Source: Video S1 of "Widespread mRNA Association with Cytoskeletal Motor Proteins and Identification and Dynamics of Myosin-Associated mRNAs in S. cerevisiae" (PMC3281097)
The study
The authors ask which mRNAs are associated with the cytoskeletal motor proteins of budding yeast (Saccharomyces cerevisiae), and use live imaging of tagged endogenous mRNAs to study where such mRNAs are in the cell and how they move.

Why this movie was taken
It is a two-colour time-lapse of one mRNA relative to sites of endocytosis, which coincide with cortical actin patches. LAS17 (the yeast WASP homologue) carries 12 MS2 hairpins at its own locus. Green is MS2 coat protein fused to three GFPs: tagged mRNA particles appear as bright foci over a diffuse cytoplasmic signal that is excluded from the vacuole and slightly enriched in the nucleus. Red is the dye FM4-64, used to show endocytic sites. The figure legend describes the cell as haploid and in early S phase; no drug treatment is mentioned. Conventional fluorescence microscopy, cells held on a gelatin pad. Single merged panel, 150 frames, clock in seconds from 0 to 298 (about 2 s per frame). Scale bar 2 µm.

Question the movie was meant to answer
Where is the LAS17 mRNA particle relative to the FM4-64 signal, and how, if at all, does its position change over about 5 minutes?

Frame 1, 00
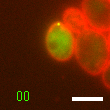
LAS17 mRNA sits at the cortex of this yeast cell, as a single MS2-tagged particle just inside the plasma membrane at the cell's tapered pole. The mRNA encodes the yeast WASP, which activates Arp2/3 at endocytic sites. There, branched actin drives the membrane inward, and each patch is known to last only tens of seconds. Around the G1/S transition, patches normally cluster at the incipient bud site or small bud, while formin-nucleated cables let type V myosin carry cargo, including some mRNAs, toward it. The experiment asks whether this transcript stays near endocytic membrane, which could favour local Las17 synthesis, or wanders.

The tapered pole is probably the polarised growth site, given the stated early S phase, but no separate bud is resolved. Free coat protein fills the cytoplasm around a darker vacuole, with a brighter central area that may include the nucleus; the particle lies well away from it, so it is unlikely to be a transcription site. FM4-64 outlines the plasma membrane almost continuously rather than as discrete patches, so the overlap shows proximity to the membrane, not yet to an individual endocytic site. Neighbouring cells contain little coat protein and no clear particle. One frame cannot distinguish anchoring from a passing encounter.

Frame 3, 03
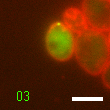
The LAS17 mRNA particle is being held at the pole cortex rather than diffusing freely. Over these 3 seconds it shifts by less than about 0.1 µm and keeps its place just inside the membrane. Freely diffusing mRNPs of this kind would typically cover several tenths of a micrometre or more in that time. Type V myosin would also carry one further: ASH1 particles in budding yeast are reported at 0.2-0.44 µm/s [PMC7650813], or roughly 0.6-1.3 µm in 3 seconds. Neither process is moving it now. Probably it is tethered to cortical actin, membrane or polarity proteins, though trapping in the narrow tip could look similar over so short a time.

The interval is also shorter than an endocytic patch's life, so a single site could still account for the hold. FM4-64 thickens at the cortex beside the pole, which might be endocytic membrane or overlap with the adjoining cell. The dye dims in all cells together, suggesting bleaching rather than uptake.

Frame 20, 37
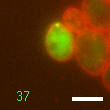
The LAS17 mRNA particle stays at the pole cortex for another 34 seconds, jittering within roughly 0.1-0.2 µm and never heading into the cell body. That strengthens the case for local retention over a passing encounter, though confinement in the narrow tip is still possible. The hold now rivals the lifetime of one endocytic patch, so the anchor is probably longer-lived, such as the polarity machinery or cortical ER, or successive patches in the same zone.

The particle fades around 15-20 s and then recovers within about 0.1 µm of its earlier place, while the cytoplasmic coat protein around it dims less. It most likely moved slightly in depth and returned, because decay or disassembly would not reverse so neatly. The later rise in coat-protein signal throughout this cell, with a smaller rise outside it, is too fast for new synthesis and probably reflects illumination or scaling.

FM4-64 now also marks a discrete compartment inside this cell, near the vacuole, and a weaker one toward the opposite pole. These are probably endosomes or trans-Golgi membranes that have already received internalised dye; FM4-64 is known to reach Tlg1/Tlg2 compartments soon after uptake [PMC10361720]. The nearer one stays about 0.9 µm from the mRNA, so the two are not associated here. The FM4-64 thickening beside the pole weakens, but general bleaching makes its turnover uncertain.

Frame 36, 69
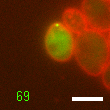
The LAS17 mRNA particle is still held at the pole cortex, now for over a minute, and its hold looks tight. In these 32 seconds it stays within about 0.1 µm, although the tip around it is several times wider and open to the cell body. That weakens simple trapping in the narrow tip and favours a physical tether, directly or through a bound protein or membrane.

In other work, Las17 stays at an individual endocytic site for about 30 s on average [PMC10011730], so one ordinary patch is now an unlikely anchor. A persistent cortical zone fits better, probably polarity proteins, cortical ER or a cluster of successive patches, though none is labelled. FM4-64 still borders the particle as continuous membrane, with no patch seen forming or internalising there. The internal FM4-64 compartment stays about 0.9 µm away until roughly 60 s, then begins to shift toward the vacuole-side flank, while the particle does not move with it.

Coat-protein brightness falls, rises and falls again along with the background, supporting an illumination or scaling origin. The particle remains compact throughout, giving no sign of mRNP disassembly.

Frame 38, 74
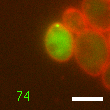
The LAS17 mRNA particle stays anchored at the pole cortex. Over these 5 seconds it shifts by only about 0.05 µm, within its earlier jitter, and remains a compact focus just beneath the FM4-64-stained membrane. This adds little beyond a slightly longer hold, but a particle that had lost its tether would probably have drifted visibly in this time.

In the small adjoining cell, an internal FM4-64 spot, probably an endosome, fades from view. It may have moved out of the focal plane, though a slight focus change could also blur it. That spot belongs to another cell and says nothing about endocytosis beside the mRNA, where no discrete patch appears or leaves.

Coat-protein signal climbs again throughout the cytoplasm while the vacuole stays dark. The background rises too, so this again fits illumination or scaling rather than mRNA release or new protein.

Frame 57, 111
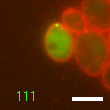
The LAS17 mRNA particle stays tethered at the pole cortex, now for nearly two minutes. Over these 37 seconds its position varies by no more than about 0.1 µm, and it ends very slightly nearer the FM4-64-stained membrane, a change no larger than its usual jitter. It makes no excursion into the cell body, so the hold outlasts several typical patch lifetimes and again favours a persistent cortical zone over one ordinary endocytic site.

The internal FM4-64 compartment meanwhile travels outward and meets the vacuole-side flank of the pole by about 88 s, leaving that stretch of cortex locally brighter. Because the signal arrives from inside, it is probably an endosome or trans-Golgi element coming up to the cortex rather than an endocytic site forming there. It settles about 0.65-0.75 µm from the particle, which does not move toward it, so the movie shows no recruitment of this mRNA to that membrane.

Coat protein dims across the cytoplasm while the particle stays distinct, consistent with bleaching or illumination rather than mRNA turnover. The pole shows no bud outgrowth, so its identity as the growth site remains an inference.

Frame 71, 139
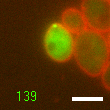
The LAS17 mRNA particle shifts a little sideways along the pole cortex while staying just beneath the membrane, so its anchor now looks slightly mobile rather than fixed. It holds its place until about 125 s, then by 135 s has moved roughly 0.15 µm toward the vacuole-side flank and largely stays there. The step is close to the size of its earlier jitter, but it persists for about ten seconds. The adjoining cells do not shift with it, which argues against stage drift, though slight rocking of this cell remains possible.

Type V myosin on a cable would normally be far faster. Slow drift of cortical ER or of a protein-bound membrane patch is more plausible, as is slack in a tether. No discrete FM4-64 patch appears at the new position, so a hand-over between endocytic sites is not shown.

The particle ends slightly elongated along the cortex, perhaps from motion or defocus; splitting is not resolved. Cytoplasmic coat-protein signal again fluctuates with the background.

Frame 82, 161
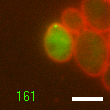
The LAS17 mRNA particle slides partway back along the pole cortex, so it is wobbling around a held position rather than travelling in one direction. It moves about 0.1 µm away from the vacuole-side flank by roughly 153 s, then changes little through 161 s, always just under the membrane. My earlier idea of a slowly drifting anchor is therefore weakened; slack in a tether, or small movements of the cortical structure holding it, fits better. The hold now exceeds two and a half minutes, with no run into the cell body that would suggest motor transport.

The elongation at 139 s resolves into one compact, round focus, so motion or defocus is likelier than particle splitting. Coat-protein signal drops sharply in the last three seconds in all cells and the background, so illumination or scaling explains it better than mRNA loss. FM4-64 remains continuous around the pole, with no discrete endocytic patch resolved beside the particle, so association with an individual site is still unproven.

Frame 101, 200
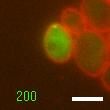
The LAS17 mRNA particle stays held at the pole cortex, now for 200 s, but it appears to loosen and partly recover within its tether. From about 169 s it weakens and broadens, moving a little under 0.1 µm toward the vacuole-side flank and slightly deeper into the cytoplasm, where it stays until 186 s. By 191-194 s it is back at the pole tip, just under the membrane and brighter, and by 200 s it is again near its 161 s place. It does not regain all of its earlier contrast.

The cytoplasmic coat protein does not fade with it, so a small excursion out of focus is likelier than bleaching or mRNP disassembly, much as at 15-20 s. A particle that had been released would probably have diffused away rather than returned, so these excursions fit a flexible link to a persistent cortical anchor.

Its net shift of about 0.06 µm is largely shared by the neighbouring cells, so it has barely moved relative to its own cell. FM4-64 still shows continuous membrane at the particle. A discrete FM4-64 compartment becomes visible again just inside the vacuole-side flank from about 191 s, but it lies roughly 0.75 µm from the particle, so the similar timing is no evidence of a link. No bud emerges.

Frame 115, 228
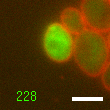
The LAS17 mRNA particle loses its compact focus at the pole cortex, the deepest dip so far, after more than 210 s of holding. It is compact beneath the membrane, and brightest at 211-214 s, after edging along the cortex toward the vacuole-side flank. By 217 s it has slid a little further, almost 0.1 µm, while dimming, and by 223-228 s it is only a broad, faint glow near that spot and slightly deeper.

Cytoplasmic coat protein at 223 s is little brighter than when the particle was distinct, so masking does not explain the loss, although the brighter cytoplasm at 228 s further reduces contrast. The cell outlines stay similarly sharp, so the particle itself probably moved in depth along the curved cortex. Release or mRNP disassembly is also possible, and no focus reappears elsewhere in the cell. Earlier dips reversed in place, so a return here would favour a flexible tether, whereas continued absence would weaken the persistent-anchor idea.

No FM4-64 patch appears or leaves at the particle. The internal FM4-64 compartment near the vacuole-side flank stays distinct and shifts slightly inward at 223-228 s. It remains about 0.55 µm from the glow, so the mRNA has not visibly joined it.

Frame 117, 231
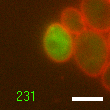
The LAS17 mRNA particle has probably not left the pole cortex. A small, faint focus can be made out at 229 s and is still there at 231 s, just beneath the membrane on the vacuole-side flank, within about 0.1 µm of the glow at 228 s. It is narrower than that glow but no brighter relative to the cytoplasm. Its easier visibility is partly contrast, because the coat-protein signal falls in all the cells and the background, again suggesting illumination or scaling.

Even so, a released mRNP would more likely have wandered off over these several seconds, and one that had disassembled should leave no focus at the same spot. Release or disassembly, which I left open at 228 s, is therefore somewhat less likely, and a particle sitting out of focus on a flexible tether fits better. Its intensity has not recovered: the focus is still far weaker than at 214 s, so loss of some coat protein or transcripts from it cannot be excluded. FM4-64 still borders it as continuous membrane, with no discrete endocytic patch there.

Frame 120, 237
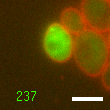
The LAS17 mRNA particle remains a faint, soft focus at the pole cortex and has not yet regained its compact form. At 233, 236 and 237 s it keeps its place just beneath the membrane on the vacuole-side flank, within about 0.05 µm of where it was at 231 s, but it stays clearly broader than at 214 s and no brighter relative to the cytoplasm. A free mRNP would be unlikely to stay in so small a region, so its persistence favours a particle sitting out of focus on a persistent anchor, without proving it.

The stronger appearance at 237 s is shared by the cytoplasm, neighbouring cells and background, so it cannot show that the particle refocused or regained transcripts or coat protein. The particle barely outshines the central cytoplasm, so partial loss since 214 s remains possible. FM4-64 still borders it as continuous membrane without a discrete patch, and the internal FM4-64 compartment lies about 0.6 µm away, leaving the anchor unidentified.

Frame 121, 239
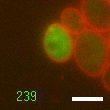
The LAS17 mRNA particle stays held at the pole cortex, with no resolvable movement in these 2 seconds. It remains just beneath the FM4-64-stained membrane on the vacuole-side flank, within about 0.05 µm of its place at 237 s. This adds only slightly to the case that it is still tethered there and was not released.

Coat-protein signal drops sharply in the particle, the cytoplasm, the neighbouring cells and the background together, so illumination or scaling explains it better than mRNA or coat-protein loss. Even in this dimmer frame the focus is soft and only modestly brighter than the cytoplasm around it, so bright cytoplasm alone does not explain its weak contrast at 237 s. It probably still sits slightly out of focus, though a partial loss of transcripts or coat protein since 214 s remains possible. FM4-64 shows no discrete endocytic patch beside it, and the anchor is still unidentified.

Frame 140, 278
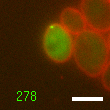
The LAS17 mRNA particle regains a bright, compact focus at the pole cortex, so it was neither released nor disassembled. While still faint it wanders: by about 247 s it has gone roughly 0.2 µm back toward the pole tip, then by 256 s it returns a similar distance to the vacuole-side flank, always close under the membrane. It brightens briefly at 256 s, dims again, and from 264 to 278 s stands out clearly while the cytoplasmic coat protein is no brighter than at 239 s. Illumination or scaling cannot explain that recovery, and the lasting loss of transcripts or coat protein I left open is now unlikely.

The particle ends roughly 0.15 µm closer to the membrane than at 239 s, against the FM4-64 signal. An FM4-64-stained speck outside the cells stays about equally sharp throughout, so focus drift does not readily explain the recovery; the particle itself probably moved in depth. These excursions fit loose attachment to the cortex, with an anchor that may itself move, better than a fixed point.

The hold now spans over four and a half minutes. The internal FM4-64 compartment stays about 0.6-0.75 µm away, no discrete endocytic patch appears beside the particle, and no bud emerges.

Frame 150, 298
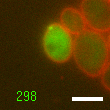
The LAS17 mRNA particle ends the movie still held at the pole cortex, so its local retention spans almost the full five minutes despite repeated dips in brightness. It is compact through 281 s, then weakens and softens from about 284 s. By 298 s it is a broader focus a little under 0.1 µm away, further along the vacuole-side flank and slightly deeper, within its earlier range and still beneath the FM4-64-stained membrane.

Coat protein brightens in the cytoplasm and background while the particle fades, so brighter cytoplasm lowers its contrast but cannot explain its own loss of intensity. Since earlier dips reversed and an FM4-64-stained speck outside the cells stays equally sharp, a small movement of the particle in depth is likelier than disassembly or focus drift, though no recovery follows to confirm it.

Overall, the particle is retained at the cortex but not at one point: it ends about 0.35 µm along from its starting place, allowing for the cell's own shift, after moving back and forth, with no sustained motor-like run. It behaves as if loosely attached to a cortical structure that may itself drift. It joins neither a resolved endocytic patch nor the internal FM4-64 compartment, so the anchor, the pole's identity as a growth site and any local Las17 synthesis remain unproven.

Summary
In budding yeast, Las17 (yeast WASP) activates Arp2/3 at endocytic sites, where branched actin helps pull membrane inward. Here a LAS17 mRNA particle, marked by MS2 coat protein, stays in the cortical region of the cell's tapered pole through 298 s, with no run into the cell body. It does not stay at one exact point: it moves from the pole tip at 00 to the vacuole-side flank by 237-298, about 0.55 µm in all, or roughly 0.35 µm after allowing for cell shift. The path goes back and forth, with a step of about 0.14 µm at 125-135 that partly reverses, a larger shift between 194 and 239, and a 0.2 µm excursion to the tip and back at 239-256. The particle dims at about 15-20, 169-191 and 217-261 s and recovers at least partly each time, fitting small movements in depth; it softens again from 284 s. Loose or slowly mobile cortical attachment fits better than free diffusion or sustained motor transport. The anchor is unidentified, and no bud emerges.

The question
The movie answers this partly. Position is fairly clear: the particle lies beside or overlapping the FM4-64-stained periphery at 00, 74 and 161, sits about 0.1 µm deeper at 231-243, and is close to the membrane again by 278. It creeps along the cortex from pole tip to flank without a long excursion. Association with endocytosis is not clear, because FM4-64 outlines the plasma membrane continuously and no individual patch can be followed at the particle. FM4-64 does mark discrete compartments inside the cell. The clearest structure lies near the vacuole to about 60 s, reaches the flank cortex by about 88 s, and is seen as a separate spot inside again from about 191 s, though it may not be one compartment throughout. It stays about 0.45-0.95 µm from the particle, so the mRNA does not ride with this internalised membrane. Overlap in one focal plane therefore shows membrane proximity, not co-localisation with an endocytic site or movement with actin. One cell cannot show how typical this is: in the study's other LAS17 movie a particle stays near the periphery for about a minute, and after a gap a focus is seen about 3 µm away, again at the edge, though it may not be the same particle.

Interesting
1. The particle creeps along the cortex at about 0.02-0.03 µm/s even in its faster steps, roughly a tenth of the 0.2-0.44 µm/s reported for ASH1 particles [PMC7650813]. Its anchor could be cortical ER, a moving polarity zone or actin patches, where ADC17 mRNA is known to gather in stressed yeast [PMC9276530]. I am fairly confident of the net shift, less so of its cause. Three-dimensional tracking with ER, Cdc42 or Abp1 markers, and with latrunculin, would test this.

2. FM4-64 fills internal spots in the tagged cell but reveals no clear vacuole-membrane ring over five minutes. Dye has therefore probably been taken up into endosomes or trans-Golgi membranes without much reaching the vacuole, perhaps because staining was recent; bleaching could also hide a weak ring. The spots are clear, their identity less so. A dye pulse-chase with Tlg2, Abp1 or Sla1 markers would measure endocytosis on these pads.

3. The coat-protein-rich cell shows one prominent focus in this plane, which might be one transcript, several packaged together, or retained hairpin fragments. The focus is clear, but its composition is a guess. Single-molecule FISH against LAS17 coding sequence and hairpins, in cells with and without coat protein, would distinguish these and test for tagging artefacts.

